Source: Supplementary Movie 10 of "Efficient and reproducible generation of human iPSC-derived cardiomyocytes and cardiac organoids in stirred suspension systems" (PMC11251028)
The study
The authors turn human induced pluripotent stem cells into cardiomyocytes in a stirred bioreactor, where the cells aggregate into embryoid bodies and are treated with a Wnt activator (CHIR99021) and later a Wnt inhibitor (IWR-1). They examine the resulting cells, and adjust the protocol to make larger spheroids, which they call bioreactor-derived cardiac organoids.

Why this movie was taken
It is part of the basic description of these organoids. It shows one whole organoid at differentiation day 15. The paper says the organoids were made from the control line WTC-Cas9 (male WTC-11 cells with a dox-inducible Cas9); no treatment is named for this movie. The view is a single greyscale panel that looks like transmitted light, with no fluorescent marker mentioned, so dark means less light passes through. The curved edges around the organoid appear to be the dish or well. Scale bar 250 µm. No clock is printed, and frame interval and duration are not stated.

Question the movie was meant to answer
What does a whole, living organoid look like at this stage, and what, if anything, changes in it during the recording?

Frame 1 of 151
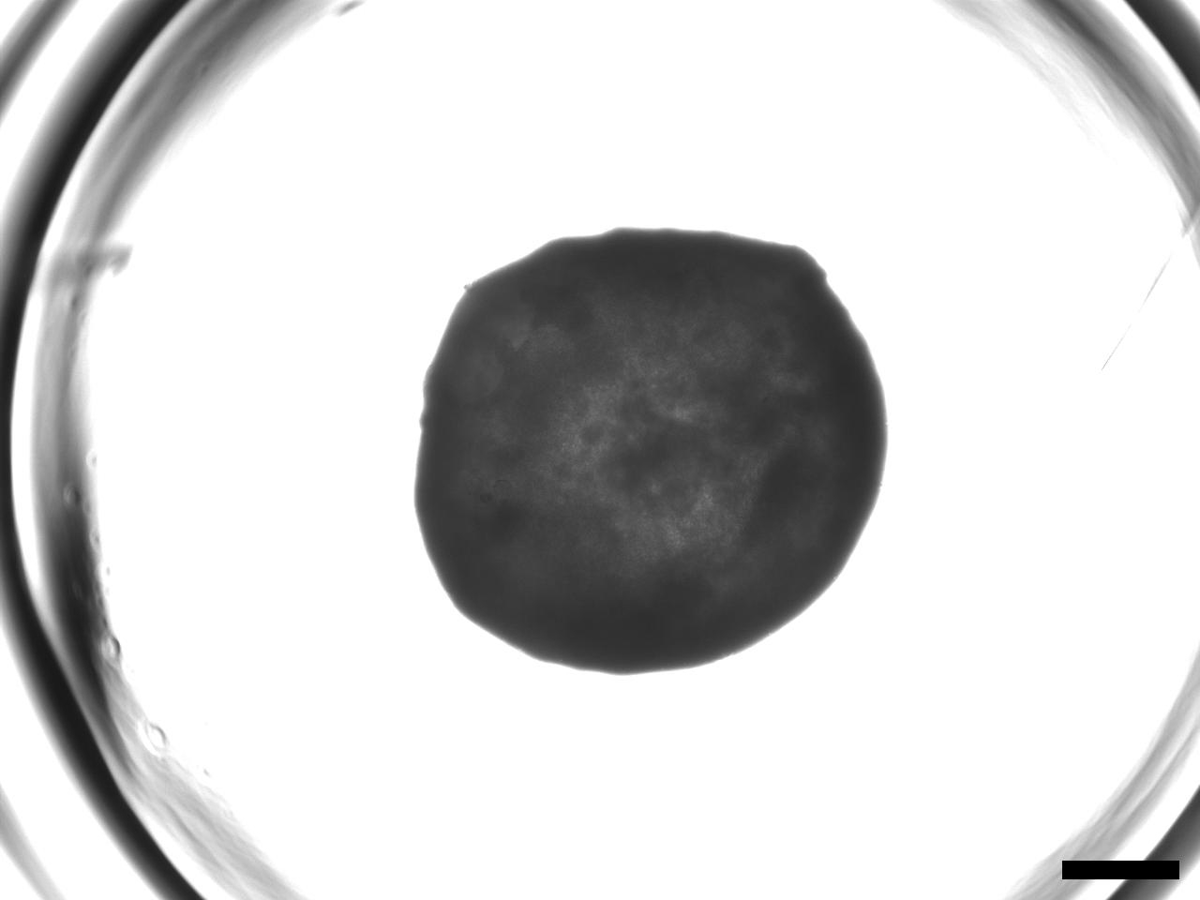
This organoid is a free-floating aggregate of human iPSC-derived cells that have been pushed through mesoderm by a Wnt activator and then toward the heart lineage by a Wnt inhibitor. By day 15, cultures of this kind are generally rich in immature cardiomyocytes. In such cells, an action potential opens calcium channels, the calcium rise engages the sarcomeres, and gap junctions pass excitation to neighbours, so that a whole aggregate can shorten together, often without outside pacing. The recording can therefore test whether this tissue contracts spontaneously, whether all of it takes part, and whether it relaxes back to the same shape.

At the start the organoid is one cohesive body, about 1 mm across by the scale bar, with a smooth, slightly angular border and few loose cells, which argues against wholesale disintegration. Its tissue blocks most of the light, as a thick, dense mass would. The middle transmits slightly more light in irregular patches while the periphery stays darker, so the interior is uneven; it may hold looser tissue or small cavities beneath a denser outer layer, but a projection through the full depth cannot settle this. One still frame cannot show whether the muscle is resting or mid-contraction, so this outline serves only as the reference.

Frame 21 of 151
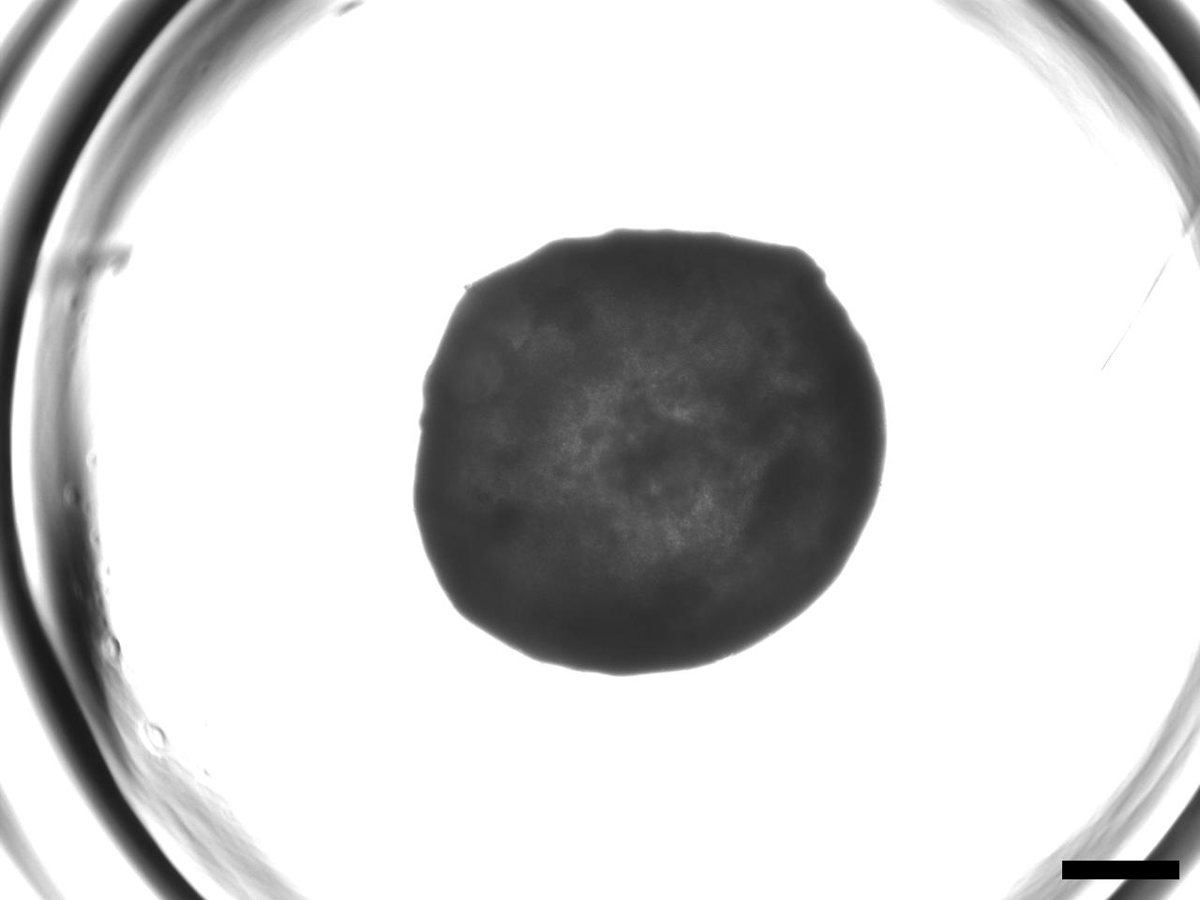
The organoid only settles over this interval, with no contraction in any frame. Its border keeps the same corners and small notches, and the whole outline creeps by about 3 µm, one side rising as the opposite side sinks. Muscle shortening should draw opposite edges together, so this is a small shift of the body. The creep slows steadily to about a third of its starting offset, which fits a soft aggregate coming to rest after some disturbance better than free drift at a constant pace. The inner patches keep their arrangement and move by no more than a few micrometres.

This stretch is probably a resting phase, with the cardiomyocytes' calcium low and their sarcomeres relaxed. The disturbance could be handling of the dish, or a contraction that ended before the recording began. Contractions too weak to move the tissue would not be seen. With the frame interval unknown, this stillness cannot be turned into a beating rate, nor taken as evidence that the tissue is non-contractile.

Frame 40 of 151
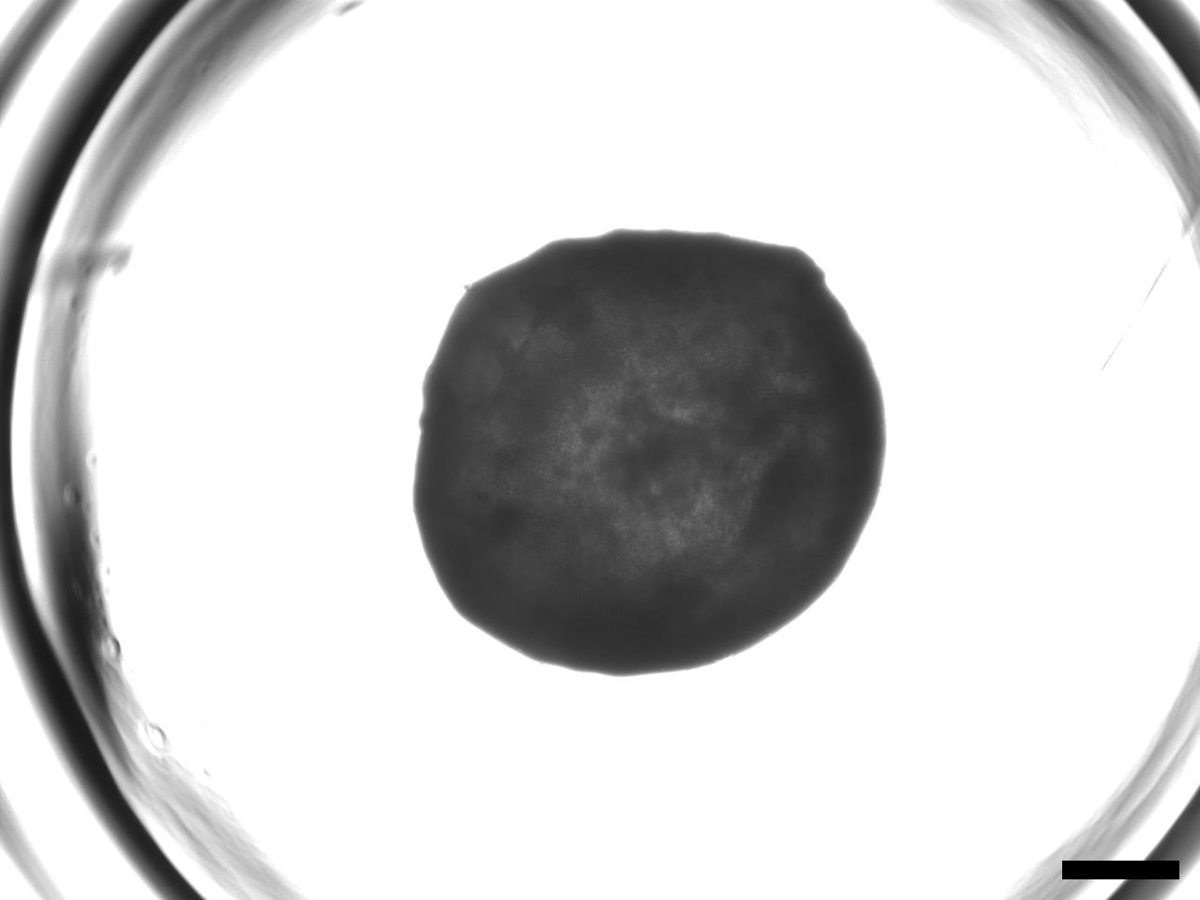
The organoid stays at rest: its corners, notches and internal patches keep their places throughout this interval, and no two opposite edges draw together. The slight creep seen earlier continues but keeps slowing, adding only about 1 µm, so the aggregate is probably coming to rest on the bottom of the well rather than floating freely. The interior's faint changes in contrast are too small to count as tissue movement.

The stillness holds from frame to frame, so neither a sustained contraction nor a brief twitch of the border occurs here. If the cardiomyocytes are beating, they are probably in a long pause between spontaneous action potentials, with calcium low and sarcomeres relaxed; weak or local shortening hidden within this thick tissue would look the same. Without a time scale, the pause cannot be given a duration.

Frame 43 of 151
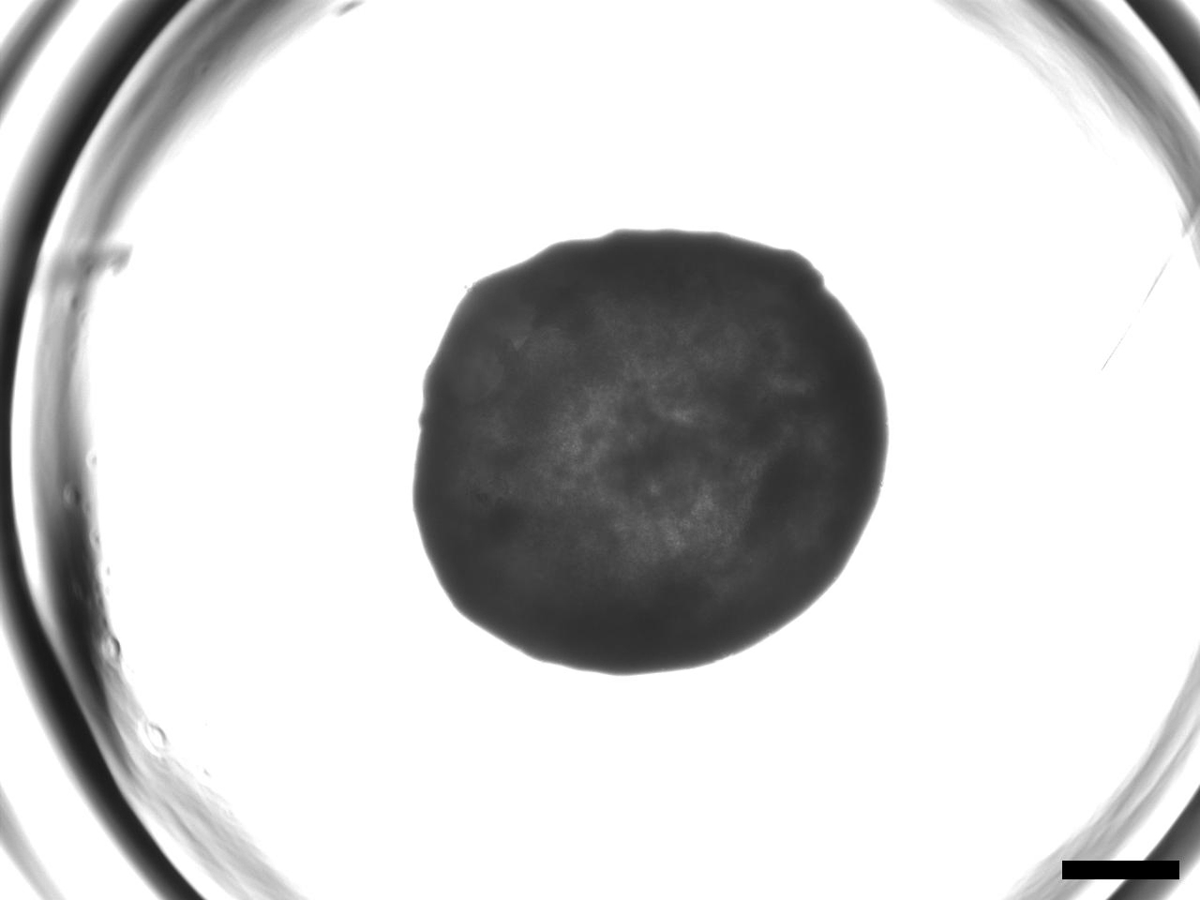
The organoid has begun to contract, the first sign of shortening in this movie. The tissue stays at rest through frame 42, then changes shape within a single frame step. The shoulder with a small notch beneath it (the notched shoulder) draws inward by about 7 µm, while the flank beyond the notch bulges outward by about 6 µm. In the same step the border beside the opposite shoulder, which carries a tiny tag (the tagged shoulder), moves in by about 5 µm. Tissue patches under both shoulders shift toward the middle by about 5–7 µm, so the interior takes part and this is not drift of the whole body.

Inward and outward movement side by side is what contracting muscle in a nearly incompressible mass should produce: where cardiomyocytes shorten, they push less active or softer tissue outward. Underneath, an action potential has probably raised calcium and engaged the sarcomeres, but voltage and calcium are not visible here. Both shoulders move within the same frame step, so the frames cannot show where excitation began. A slight tilt remains possible from one frame; continued deformation followed by recoil would support a beat.

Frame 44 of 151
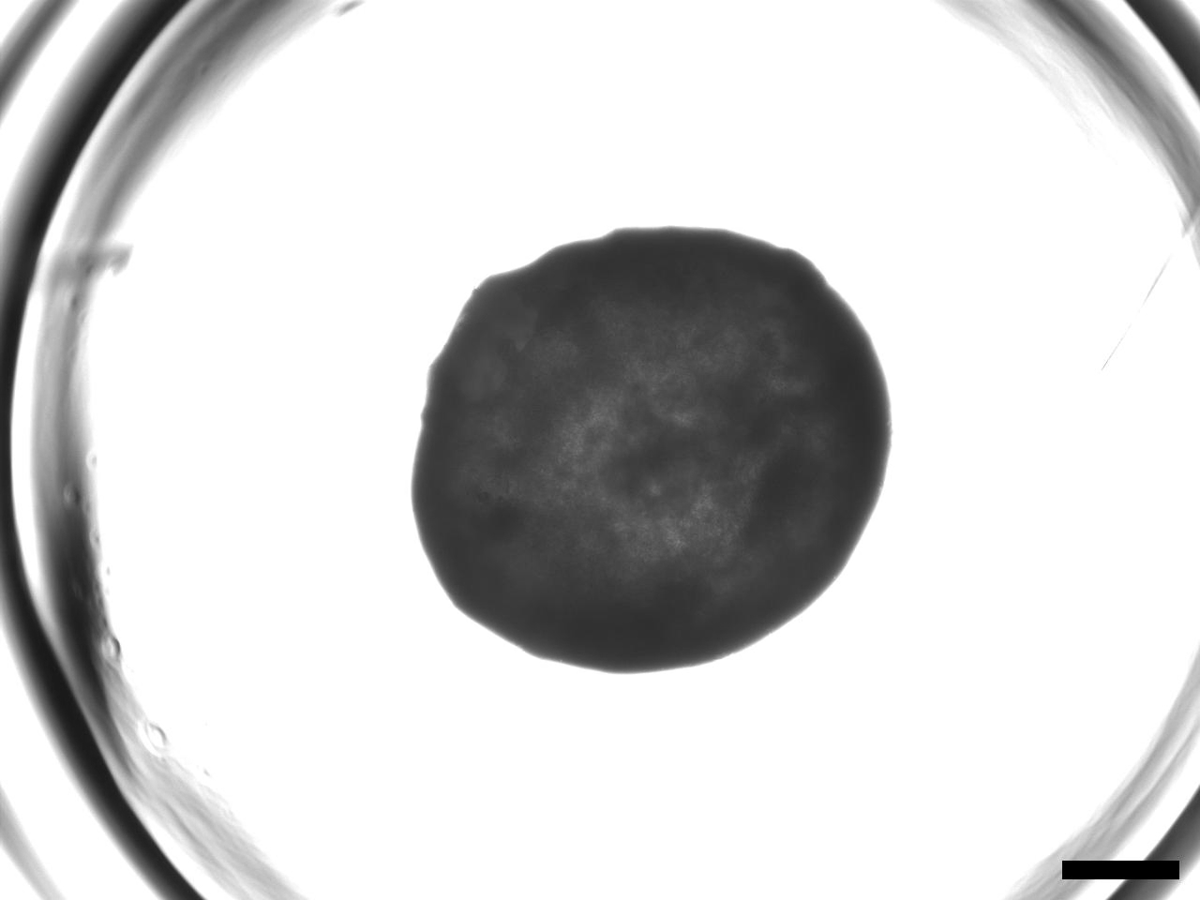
The organoid is now clearly contracting: within one frame step the deformation of both shoulders and the interior grows several-fold. The tagged shoulder is drawn in by roughly another 10 µm, to about 15–19 µm, leaving a shallow hollow in the border beside it. The notched shoulder flattens, and the flank beyond the notch and the border between the shoulders push outward by about 10 µm. Inside, patches under the two shoulders and below the border between them move toward the middle, by up to about 15 µm, and the area they cover is now roughly 3% smaller than at rest. Drift would carry everything one way, so the contraction suggested in the last note is strengthened.

Cardiomyocytes across much of the tissue beneath these shoulders are probably shortening together, displacing softer or less active tissue at the rim. The middle itself moves less, as the point on which the surrounding tissue converges would. The far side of the border moves in by only 3–5 µm, so full participation remains unproven, as does recoil.

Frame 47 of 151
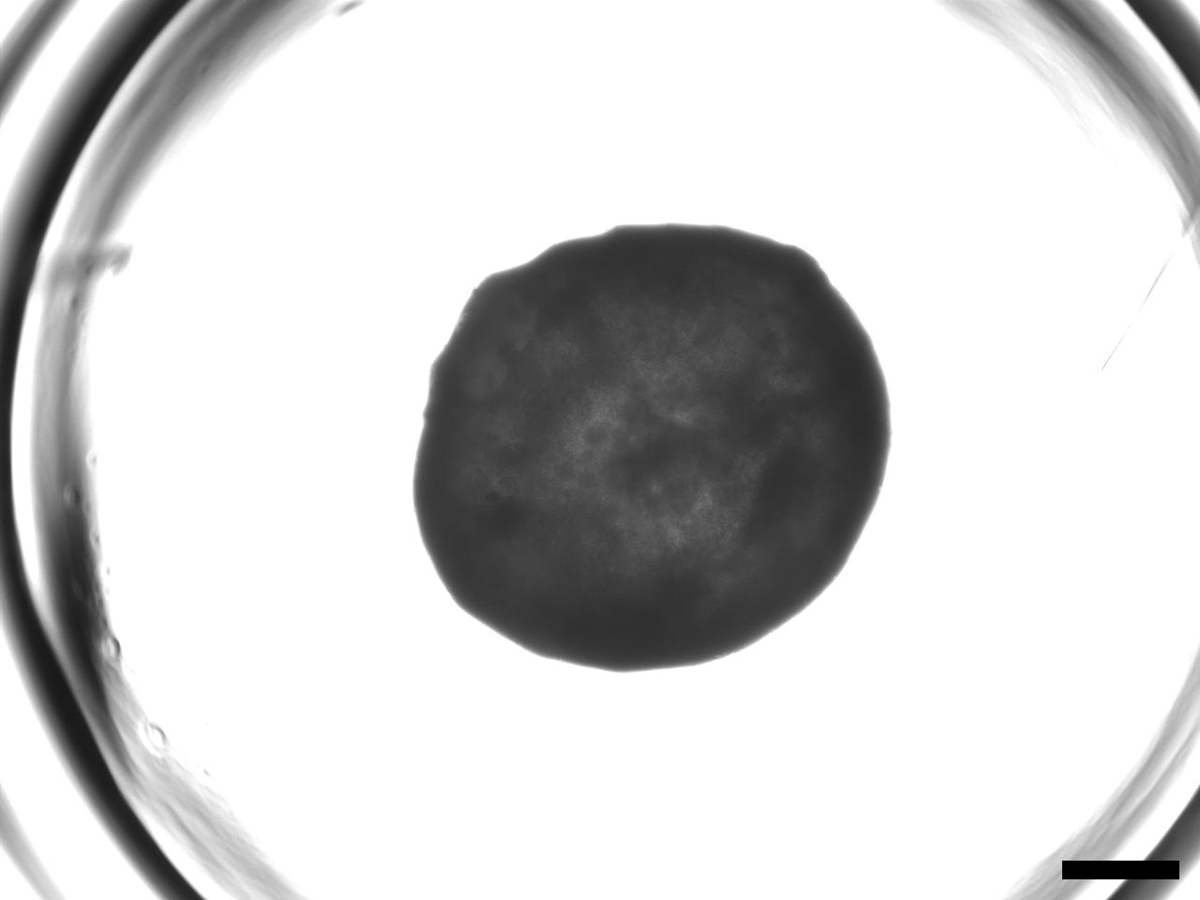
The organoid reaches the peak of its contraction in this interval and only starts to turn toward relaxation. The inner patches draw closer together until frame 46, when they cover about 5% less area than at rest, some 2% shorter along one axis and 3% along the other, and they barely loosen by frame 47. Shortening has therefore built up over about four frames. The far side now joins in: patches in the lower interior, away from the shoulders, move toward them by nearly 10 µm. The outline is still changing too. The hollow beside the tagged shoulder fills by about 5 µm, the notched shoulder moves out by about 8 µm, the border between them rises by about 6 µm, and the flank on the tagged side draws in.

The border recovers in places while the interior is still near maximal shortening, so border recovery alone does not mean lost tension. Later involvement of the far side could reflect excitation spreading through gap junctions, or passive pulling by tissue that shortened first. In cardiomyocytes generally, calcium stays raised for a while after the upstroke, so a short plateau before relaxation is expected; a slight roll of the body may add to these shifts.

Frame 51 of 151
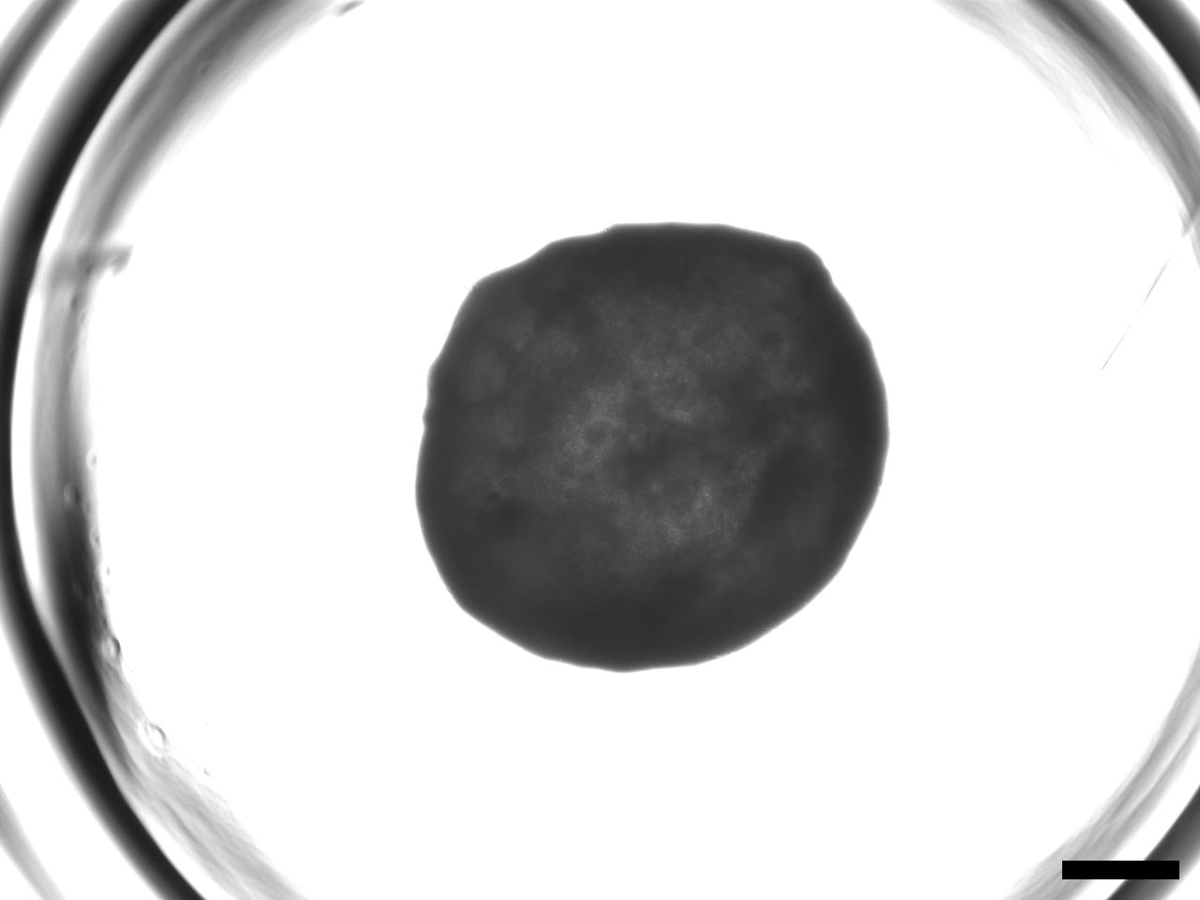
The organoid has started to relax, but slowly: its inner patches still cover about 4% less area than at rest, compared with 5% at the peak. The tagged shoulder moves back out by roughly 6 µm, and tissue beneath it by a similar amount. The notched shoulder moves outward by about 9 µm, which takes it beyond its resting position, while the flank beyond the notch draws in by about 5 µm. Patches in the lower interior keep moving toward the shoulders by another 6 µm, so not every region is recoiling.

The fast rise of shortening followed by this slow first loss fits calcium clearing gradually while many cross-bridges remain attached. The notched shoulder's overshoot shows that its outward movement is not simple recoil; the organoid has probably rolled slightly toward that side as it contracted, or still-shortened tissue elsewhere pushes it out. The border between the shoulders also stays raised. The central patches keep their arrangement, and no second contraction appears.

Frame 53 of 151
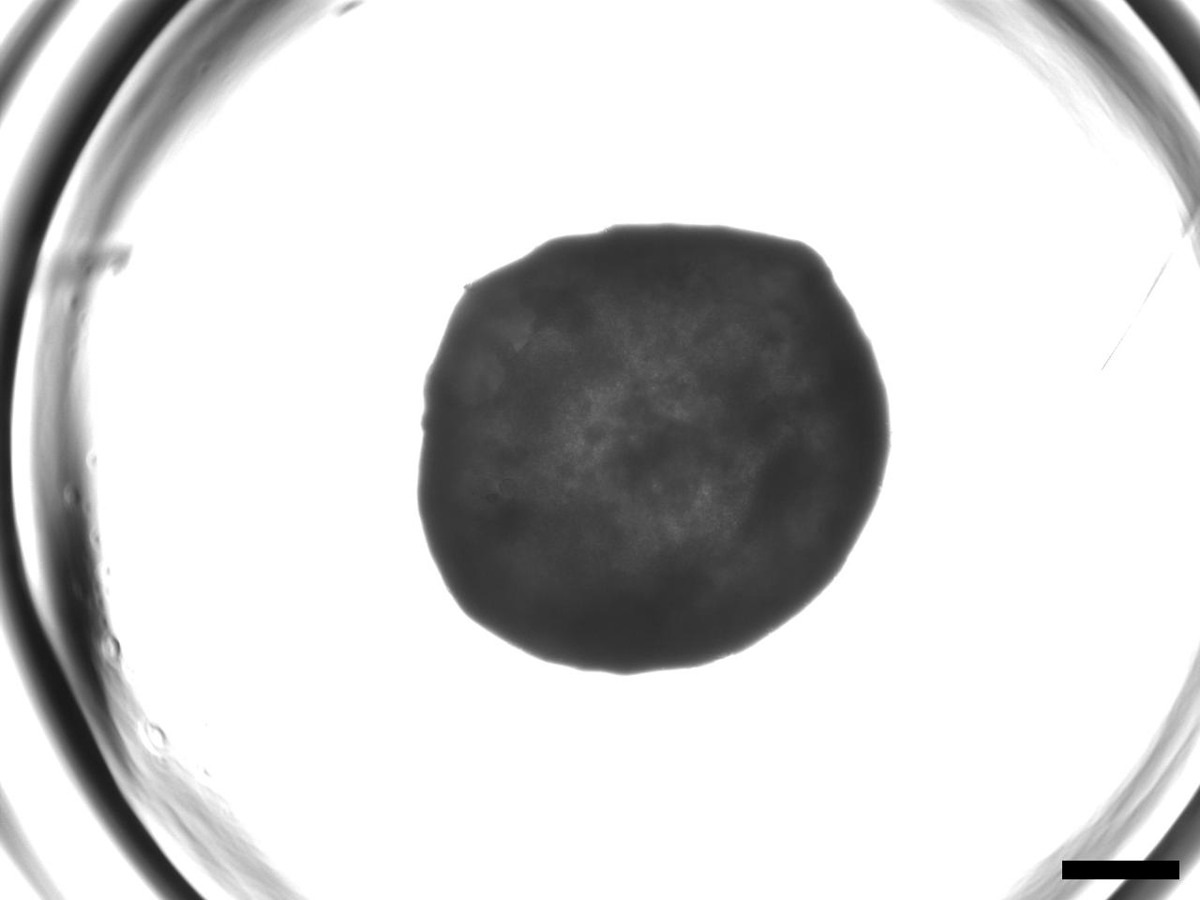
The organoid relaxes faster now, led by an abrupt release at the tagged shoulder. Tissue just beneath that shoulder slides back outward by about 15 µm, some 9 µm of it in the first frame step, and the corner sharpens as its tiny tag returns to profile, as if surface that had been tucked in or turned away is unfolding. The border between the shoulders, still raised, begins to sink by about 2 µm, and the notched shoulder changes by only 2–4 µm. The inner patches now cover between 3 and 4% less area than at rest.

Cardiomyocytes near the tagged shoulder are probably losing tension here, or stretched neighbouring tissue is releasing them late. Patches in the lower interior still move toward the shoulders by about 7 µm even as the border below them moves out by about 5 µm. Border and interior moving in opposite directions cannot be a simple shift of the body; a roll of the thick aggregate, or lower tissue still under tension, would do it. No new contraction appears.

